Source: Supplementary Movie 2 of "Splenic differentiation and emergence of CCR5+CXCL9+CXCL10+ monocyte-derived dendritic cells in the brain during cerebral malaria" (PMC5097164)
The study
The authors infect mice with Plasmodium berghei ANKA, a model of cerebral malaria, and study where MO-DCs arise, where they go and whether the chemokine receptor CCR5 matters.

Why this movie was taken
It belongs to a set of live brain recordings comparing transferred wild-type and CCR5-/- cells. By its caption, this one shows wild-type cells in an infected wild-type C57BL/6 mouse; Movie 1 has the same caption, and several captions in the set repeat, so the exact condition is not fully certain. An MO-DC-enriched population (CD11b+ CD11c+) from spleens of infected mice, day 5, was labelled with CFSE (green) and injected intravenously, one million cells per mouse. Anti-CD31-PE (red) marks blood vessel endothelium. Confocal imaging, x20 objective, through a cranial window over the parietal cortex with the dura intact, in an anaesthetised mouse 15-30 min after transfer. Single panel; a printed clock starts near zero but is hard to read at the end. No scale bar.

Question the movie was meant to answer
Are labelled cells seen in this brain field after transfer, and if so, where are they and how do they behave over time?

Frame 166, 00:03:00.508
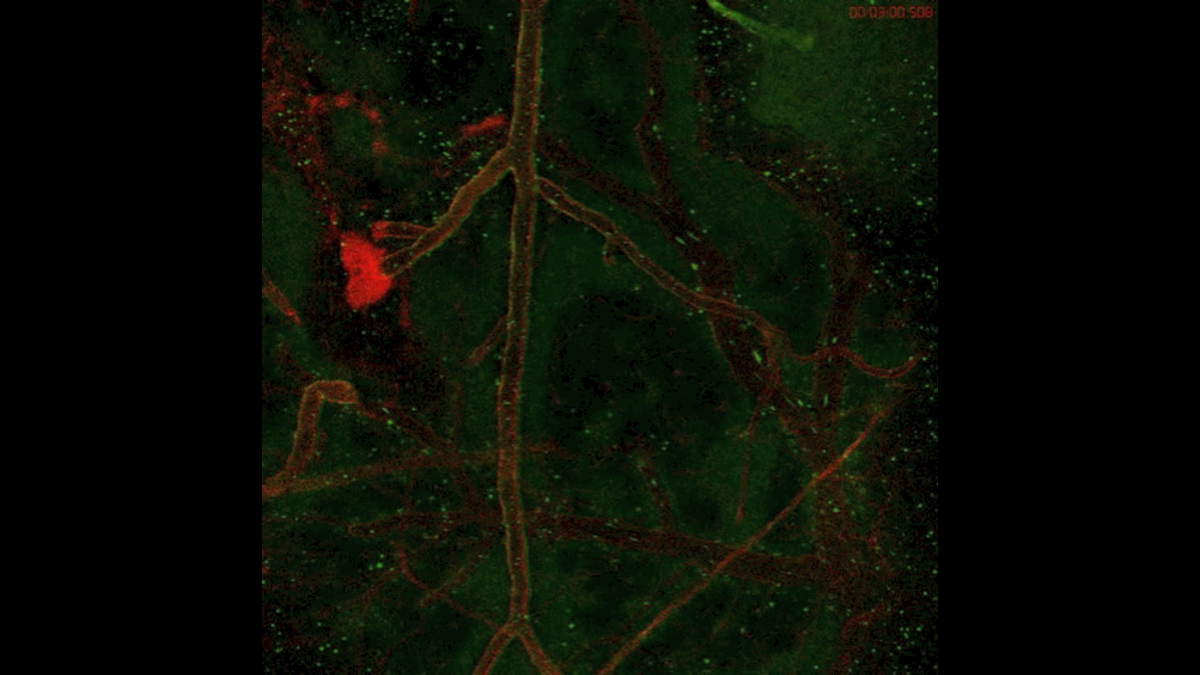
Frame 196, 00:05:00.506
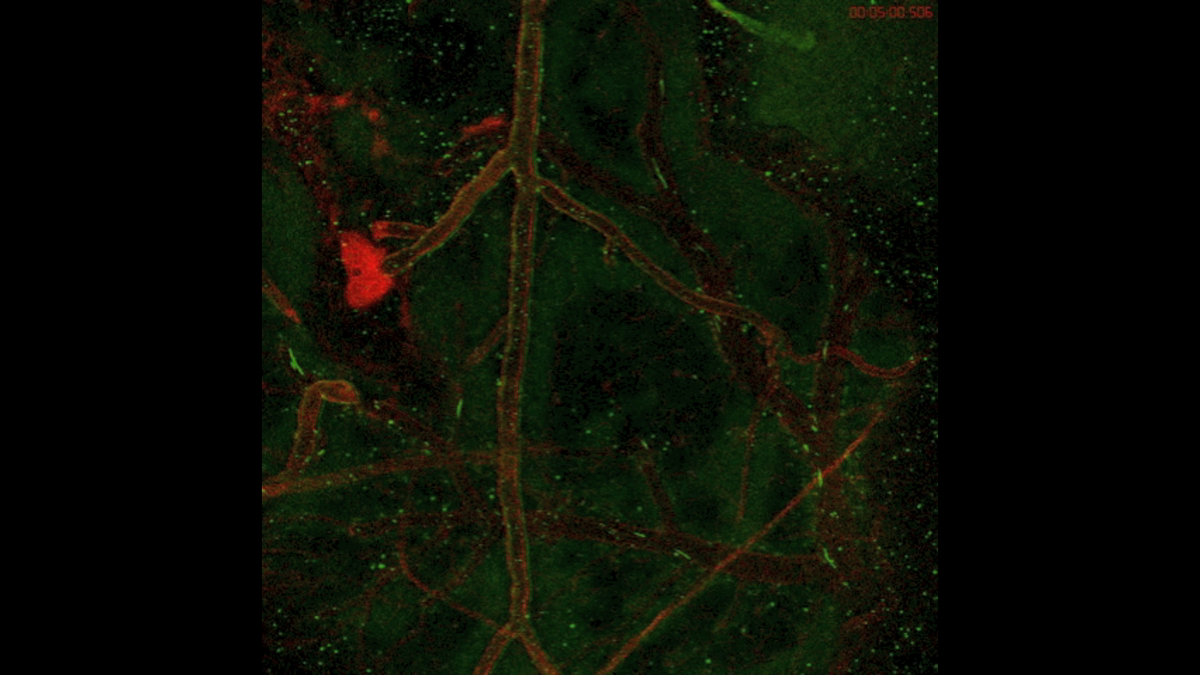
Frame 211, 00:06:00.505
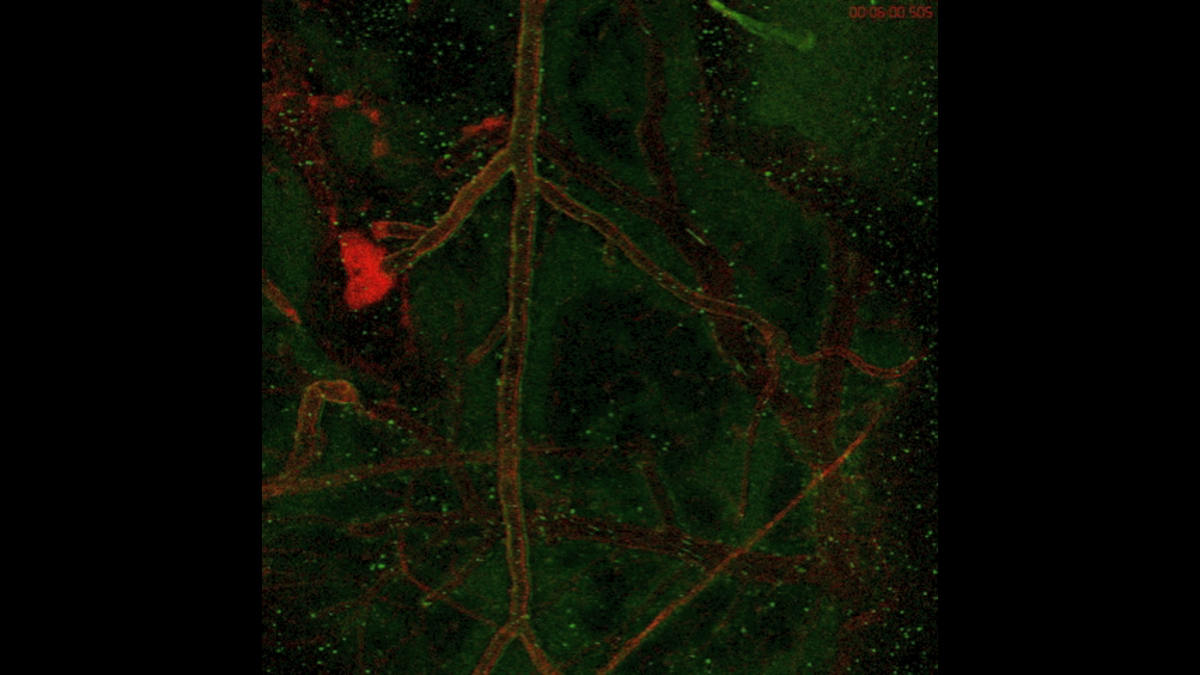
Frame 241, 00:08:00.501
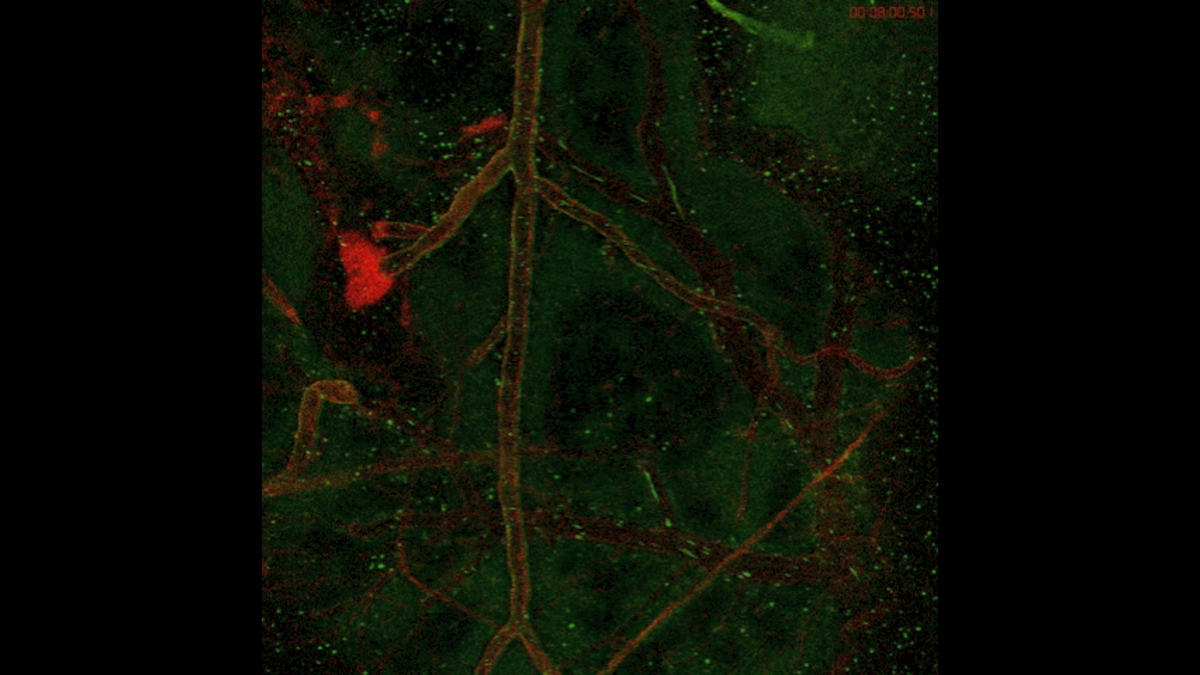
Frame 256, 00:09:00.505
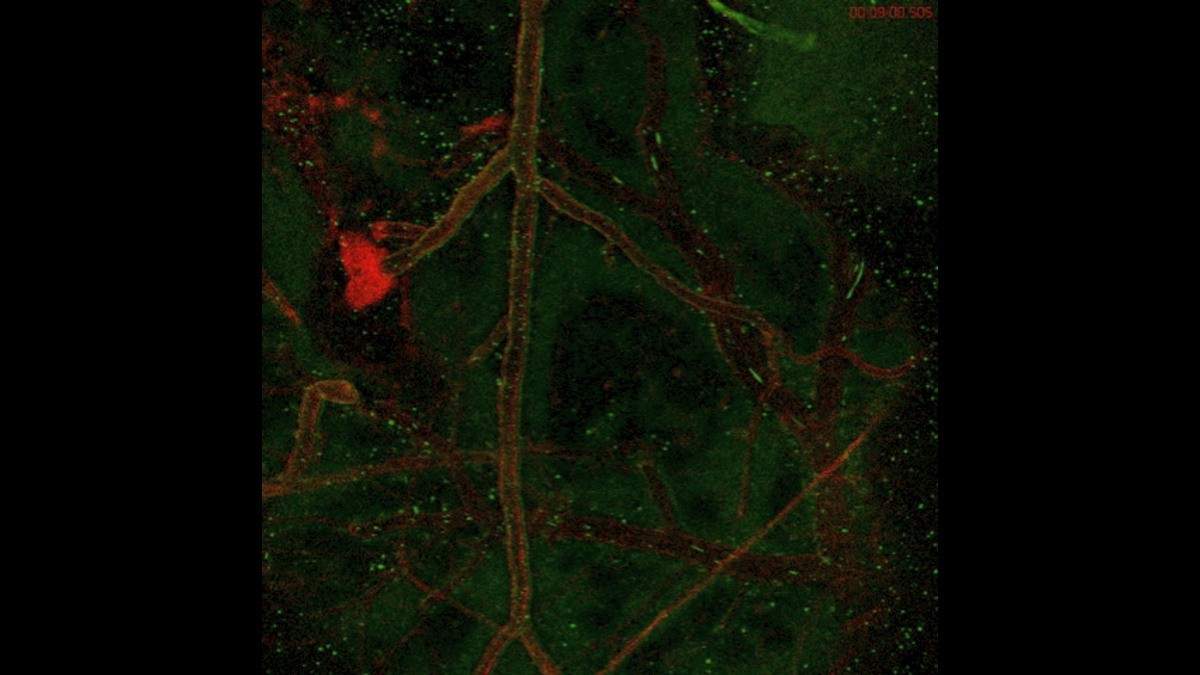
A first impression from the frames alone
A compact CFSE-channel spot creeps steadily along one vessel for 13 minutes while its neighbours stay fixed. Seen: the earlier notes follow one compact spot from 2:00 to 15:00 along a CD31-outlined vessel, over about twice the main arteriole's width, while nearby specks hold still. Rolling or flowing cells would leave this field within a minute. Known: patrolling monocytes crawl slowly on endothelium in other vascular beds, and perivascular or meningeal macrophages can also move. Inference: this is the best candidate for an adherent, crawling transferred cell. The one-minute views of the large venules could not show such behaviour if it is confined to thin vessels. An autofluorescent resident cell remains possible.

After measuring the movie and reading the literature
One green spot creeps along a brain vessel
In a living malaria-infected mouse brain, one small green spot moved slowly and almost straight along the middle of a blood vessel for 13 minutes while neighbouring spots stayed put, as a crawling white blood cell would, but the movie cannot show whether it is a transferred cell or lies inside the vessel.

What cannot be tested comes first. There is no depth information, no image before transfer and no second donor marker, and the one identity test available, colour, does not decide. Cell identity and position inside the vessel are therefore open.

What is seen is one spot. Most green objects in this brain field either streak through the large venules or stay fixed. The movie has 16 separate images about a minute apart, with negligible drift. In 14 of 14 images from minute 2 to minute 15, a compact spot advances along a CD31-stained vessel, 36.6 px net at 3.0 px/min. It keeps to the vessel midline within about 1 px. Of 232 persistent specks none shifted more than 4.3 px, and the five nearest no more than 1 px. Four slow straight chains occur in Movie 2 and none in 30 time-shuffled copies. The track is thus real, though its steps are uneven, two are slightly backward, the minute-1 spot does not fit, and the strict detector recovers only part of it.

It is not unique or confined to vessels: another creeper in Movie 2 has no bright vessel beneath it. Slow movers recur convincingly in 1 of 4 independent other recordings, Movie 3, which used CCR5-/- donor cells. Movies 4 and 5 are one recording. It and Movie 6 contain too few spots for absence to mean much.

The best explanation is a leucocyte crawling on the vessel wall, about 60%, with transferred-cell origin less certain, about 40%. Its pace, 3-6 um per minute depending on scale, is far below rolling in this model (about 5-30 um per second) and somewhat below published patrolling. Its colour lies inside the ranges of both transient, mostly flowing objects and persistent specks, and it is small for an MO-DC. A perivascular or meningeal cell lying over the vessel is the main rival.

The paper counts cells and, in the passages, Fig. 9 and supplement text read, does not describe movement. The nearest work, in the same malaria model, reports rolling and adherent monocytes (PMC4102563); crawling is known in inflamed spinal cord vessels (PMC5332504). What is left as new is one slow track along a brain vessel, of unproven identity: a lead for z-stacks and a second donor marker rather than a finding.

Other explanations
(1) Perivascular, meningeal or dural resident cell, possibly autofluorescent or dye-loaded, moving over or beside the vessel: about 25%. For: specks cover the whole field, an off-vessel creeper exists, no z or pre-transfer image, colour also fits persistent specks. Against: midline kept to about 1 px over 36 px. (2) A small labelled body (fragment, platelet-sized) carried or attached: about 11%. For: small, round, constant size. Against: no direct test. (3) Different passing cells linked by chance: about 2%. Against: 0 chains in 30 shuffles, one spot per image. (4) Drift, focus or splice artefact: about 1%. Against: checks. (5) Rolling or flow: about 1%. Mean rolling speeds in this model are about 5-30 um/s, some fifty-fold or more faster.

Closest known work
Nearest: PMC4102563 (opened). Same: P. berghei ANKA, mouse pial vessels, live imaging, monocyte lineage. Reports rolling (about 5-30 um/s) and firm adhesion, no extravasation up to 1.5 h; searches inside it for 'crawl' and 'patrol' returned no description of crawling at um/min. PMC5332504 (opened): monocytes crawling inside spinal cord vessels in EAE, displacements to 100-200 um; other disease, endogenous cells. PMC5742122 (opened): review, patrolling about 7.5-19 um/min in microvessels and 36 in carotid; our 2.8-5.6 is slower. PMC8485030 (abstract only): intravascular crawling review. PMC5097164: source, no motion analysis. Left as new: at most one um/min track along a brain vessel in this model, with cell identity open.

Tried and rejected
Drift and held frames: held frames real, drift negligible. Chance linking: rejected for slow straight chains. Colour as a donor test: inconclusive; the target lies inside both the transient and the persistent ranges (22% of transients are at or above 0.53, 38% of persistent specks at or below). Size: width 3.0-3.75 px lies within the streak range 3.0-4.5, so compatible, not proof. Arteriole or venule: transients on this vessel are about 1 per image, roughly the target alone, against 5.6 in a venule segment; cannot separate fast flow from little labelled flow. CCR5 comparison: duplicate movies and unequal spot density make it uninformative.

